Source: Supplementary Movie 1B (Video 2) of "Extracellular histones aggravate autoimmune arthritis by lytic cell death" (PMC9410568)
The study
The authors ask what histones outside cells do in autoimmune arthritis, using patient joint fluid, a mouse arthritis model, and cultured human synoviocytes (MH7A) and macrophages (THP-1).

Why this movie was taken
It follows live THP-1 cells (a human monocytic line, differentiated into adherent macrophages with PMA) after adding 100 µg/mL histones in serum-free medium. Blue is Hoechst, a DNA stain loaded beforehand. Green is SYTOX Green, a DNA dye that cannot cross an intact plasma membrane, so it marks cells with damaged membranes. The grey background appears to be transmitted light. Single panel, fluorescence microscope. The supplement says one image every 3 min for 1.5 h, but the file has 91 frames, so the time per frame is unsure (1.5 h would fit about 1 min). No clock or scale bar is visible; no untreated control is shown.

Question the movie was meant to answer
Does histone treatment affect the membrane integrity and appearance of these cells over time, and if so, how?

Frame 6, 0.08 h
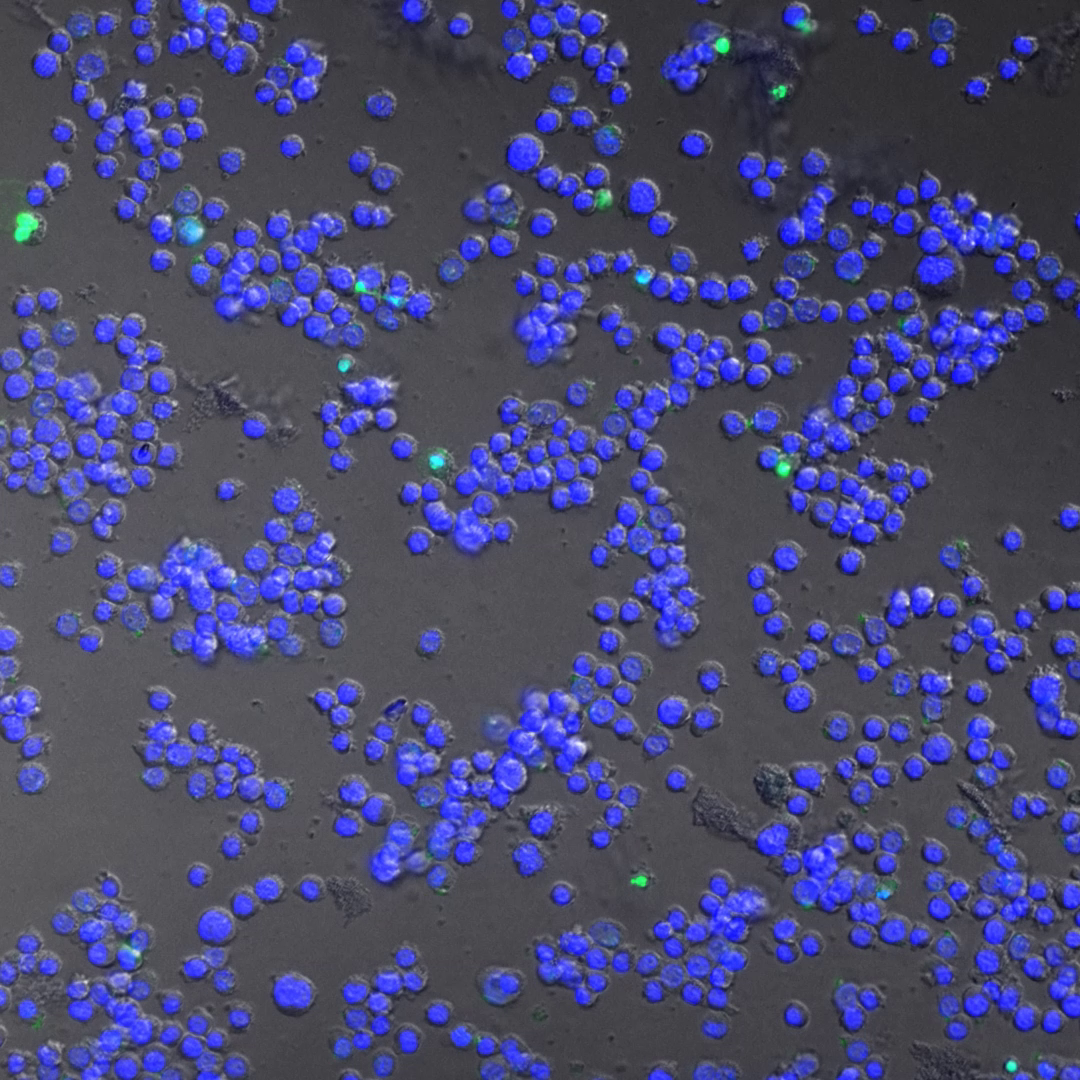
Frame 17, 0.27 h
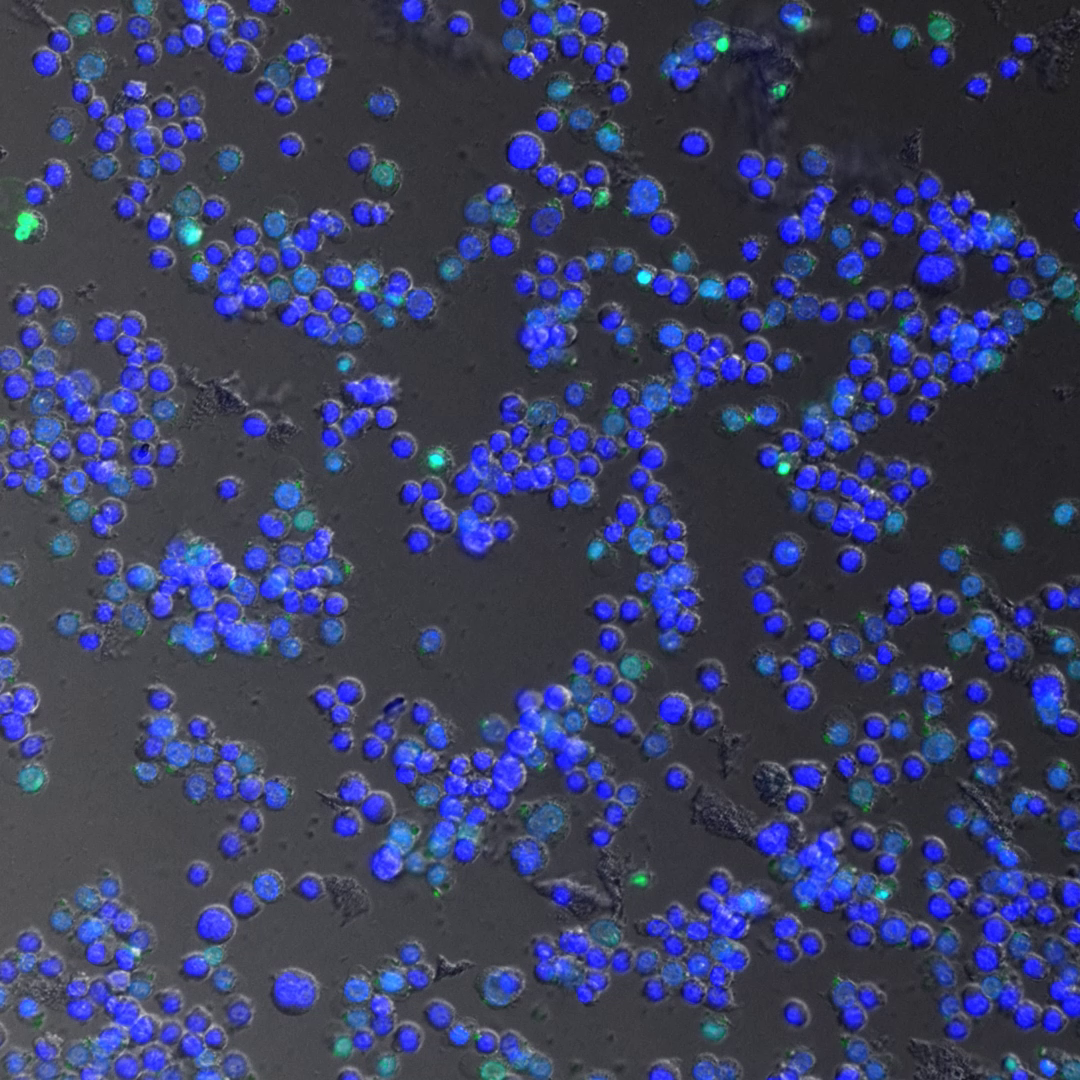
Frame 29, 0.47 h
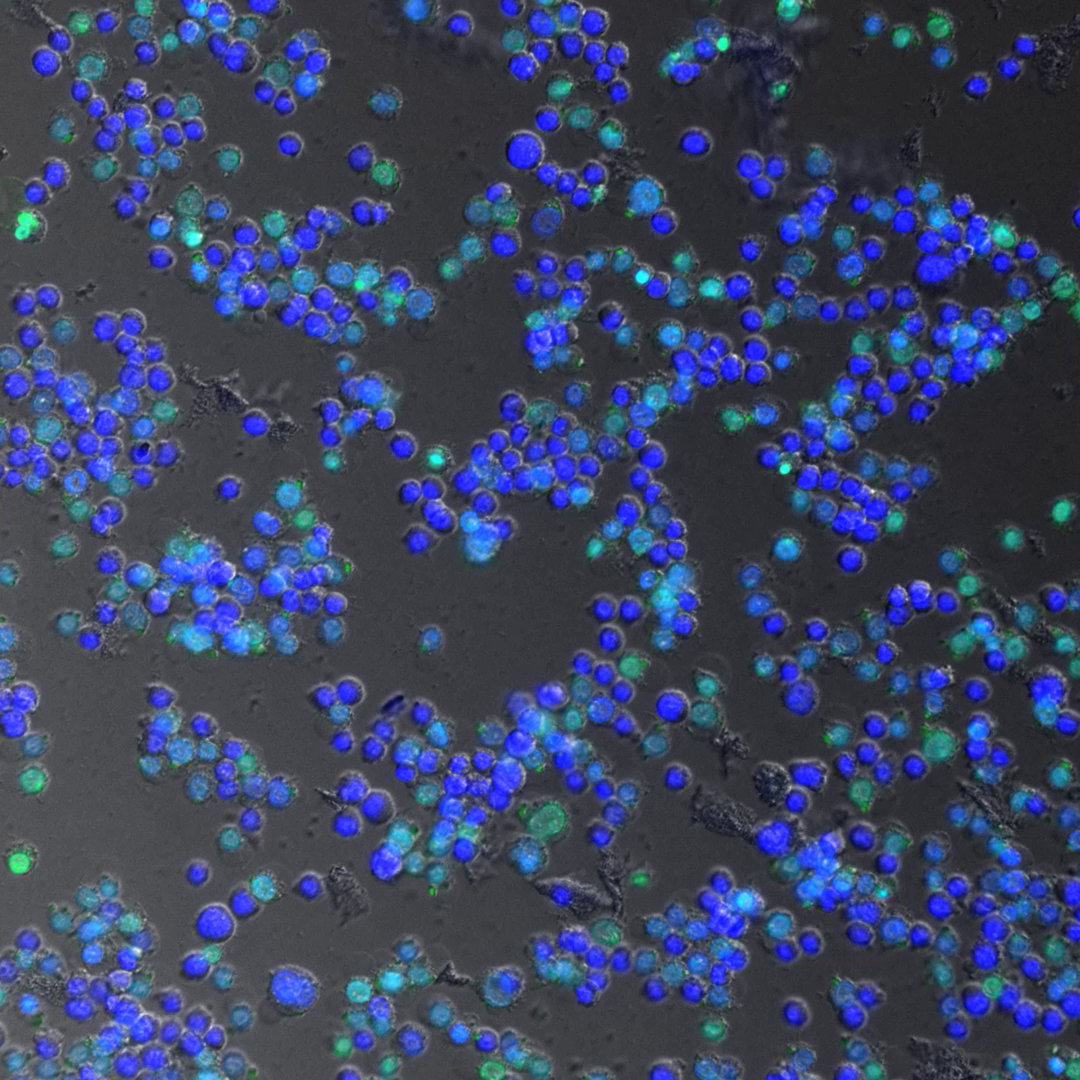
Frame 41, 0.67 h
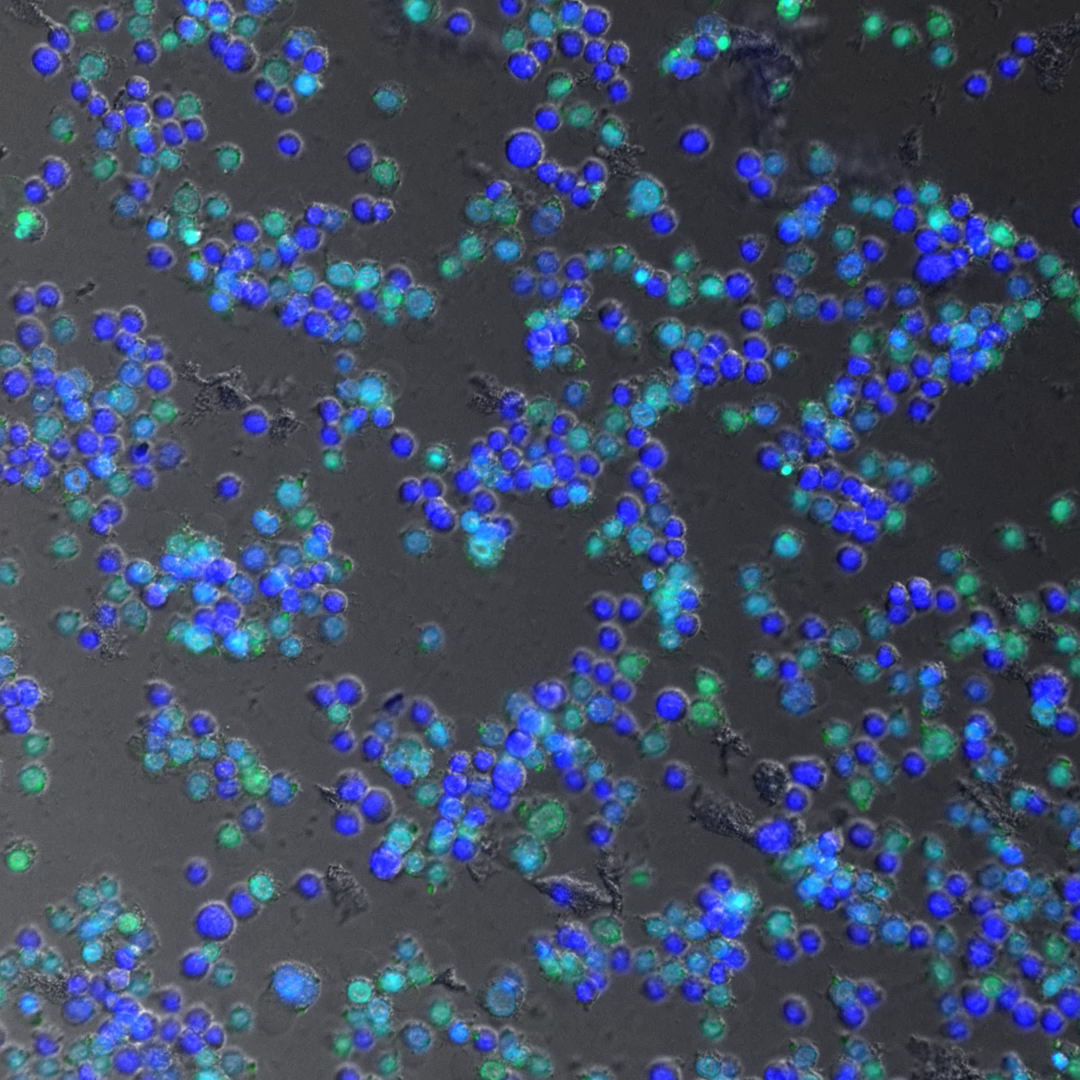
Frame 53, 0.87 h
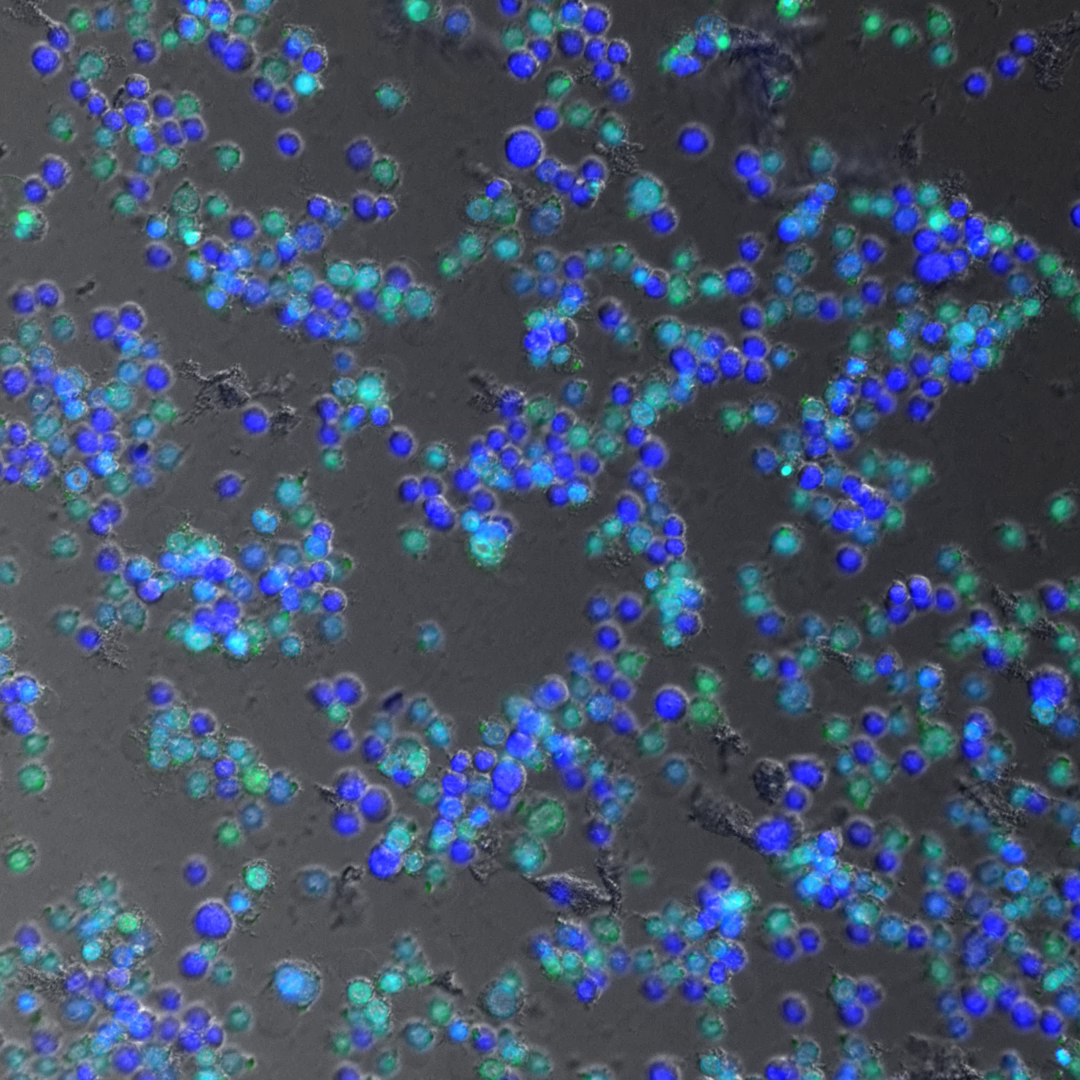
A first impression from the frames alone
Nuclei swell, pale and mottle as a distinct stage minutes before SYTOX fills them. Frames show round Hoechst-bright nuclei becoming broader, paler and mottled while SYTOX is absent or only a rim. Some ordinary cells seem to stay in this state from about 0.08 h until well past 0.4 h before nuclear SYTOX is clear. The earlier measurements found total Hoechst held during swelling and fell only as SYTOX entered. Membrane lesions are known to be able to pass ions and water before larger dyes. The inference is that histones open a small conductance first, with chromatin decondensing through ionic change, so SYTOX dates a late step. An alternative is that histones or calcium act on chromatin through signalling, without early leakage.

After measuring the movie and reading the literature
Nuclei swell as histone-hit cells start leaking
In histone-treated macrophage-like cells the nucleus of many cells swells and pales within a few frames, and in most of them a faint signal of the membrane-damage dye is already rising within about one frame, so the movie does not show a separate dye-free stage.

No untreated THP-1 movie, ion or calcium signal, or graded-size dye is available, so no cause is tested here. What can be tested is order and size of change.

Histones make these THP-1 cells leak. The first reader saw nuclei swell, pale and mottle, apparently minutes before SYTOX Green arrived, and proposed a small early conductance.

The nuclear change is real. Single nuclei expand and mottle within two to five frames while neighbours in the same field stay compact. Of 346 isolated nuclei, 143 paled abruptly. Among the better isolated of these, half-maximum area rose 1.62-fold early (n=32), 1.36 in the middle (n=19) and 1.24 late (n=13), against 1.02-1.05 in SYTOX-negative controls. It is not universal: 20 of 98 SYTOX-gaining cells had no area step. Total Hoechst roughly holds at first, though clipping limits that claim.

A common SYTOX-free stage is not supported. With grey, Hoechst cross-talk and quiet-cell signal removed, green exceeds three standard deviations one frame after paling onset in about 131 of 141 cells; four lag five frames or more. Aligning on area avoids dependence on Hoechst brightness and is less clean: 12 of 63 paling cells lag three frames or more and five lag five or more. Including cells without paling, 19 of 90 do; those never turning positive were late and fit defocus, though I viewed only one. Delaying green by five frames was recovered as a median of five in early cells but only three to four later, so the test is weaker there. Part of the first green step may be residual cross-talk.

What the eye caught is a difference in speed. Paling is 80% complete in three frames, with SYTOX at 12% of its later level; half-filling takes about 9-13 frames. On a bright blue overlay that green is invisible.

The likeliest account, by inference, is one breach with fast water and ion exchange and slow dye accumulation; isolated nuclei swell when cations and crowding are lost. Against it, cells that paled faster gained SYTOX more slowly (rho -0.35), and a short lead or a minority with a real lead remains possible.

In MH7A, 8 of 146 nuclei gained SYTOX, with median area change only 2-5%.

The paper reports SYTOX cytotoxicity and population curves; Figure 2 was opened, the S1 and S2 images and Figure 3C were not. The nearest paper found nuclear condensation at pyroptotic rupture. Expansion in histone-treated THP-1 is the small new part, seen in one movie.

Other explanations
1. A small conductance opens first, SYTOX passes later (first reader). For: 5 of 63 area-aligned paling cells lag >=5 frames and 12 of 63 >=3; swelling is mostly done at low SYTOX; the negative paling/SYTOX correlation; pyroptosis has a restrictive-pore stage (PMC6294780). Against: median lag 0-1 frame; a shared 5-frame lead would have been seen in early cells. About 0.20, for a minority or a lead of a frame or two.
2. Chromatin signalling (calcium, PAD4) without a leak. For: calcium-driven decondensation in NETosis (abstracts only). Against: dye already rising at +1 frame in most cells. Not tested. About 0.05.
3. Defocus or display. For: focus drifts later; 13 late area steps without paling, 8 never SYTOX-positive, one viewed and simply blurred (the others were not viewed). Against for early events: compact neighbours, controls about 1.04x. About 0.05.
4. Hoechst displaced, quenched or colour-shifted. May explain the later Hoechst fall and part of the first green units (Hoechst photoconversion to green is known, abstracts); does not explain area growth with near-constant total. About 0.05.

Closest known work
NEAREST: PMC6294780 (passages read). Macrophage pyroptosis, Hoechst and SYTOX Green, aligned per cell. Whole-cell swelling begins about 13 min before rupture; the nucleus rounds and CONDENSES with SYTOX entry. LEFT AS NEW: in histone-treated THP-1 cells the nucleus EXPANDS at about SYTOX onset, in one movie.
PMC2762040 (passages read): isolated nuclei swell without cations unless crowding is replaced; same physical effect, not dying cells.
PMC3720895 (passages read): electric-pulse pores cause colloid-osmotic swelling and rupture of U937 cells; no nuclear swelling in passages read.
PMC12338662 (preprint, passages read): histone-treated endothelial cells take up SYTOX and some recover; no nuclear timing seen.
PMC11732447 (passages read): histone globular domains make membranes leak; no nuclear morphology seen.
PMC9224270 (passages read): macrophage lytic death by histones; no nuclear kinetics seen.
PMC4726729 (passages read): pore-forming toxin, cell swelling and necrosis.

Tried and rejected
Fixed-threshold area understated late swelling, replaced by half-maximum area. The first 'never-swelling' controls contained SYTOX-gaining cells (sd 9.8), replaced by 59 SYTOX-negative cells. Raw green minus red varied with blue by about 1.5 units, corrected; the correction came from frame-1 pixels, including nuclear edges, and may be incomplete for swollen nuclei. Uncorrected green above 10 units gave a lag of up to 24 frames in one cell (541,226) and 9-12 in others; that is a sensitivity effect in most, but this cell still lagged 10 frames when area-aligned. Area-only alignment without requiring paling gave 19 of 90 lags >=5. The 5-frame delay control was only partly recovered in middle and late cells. Cells swelling in frames 2-3 have a baseline of one or two frames.

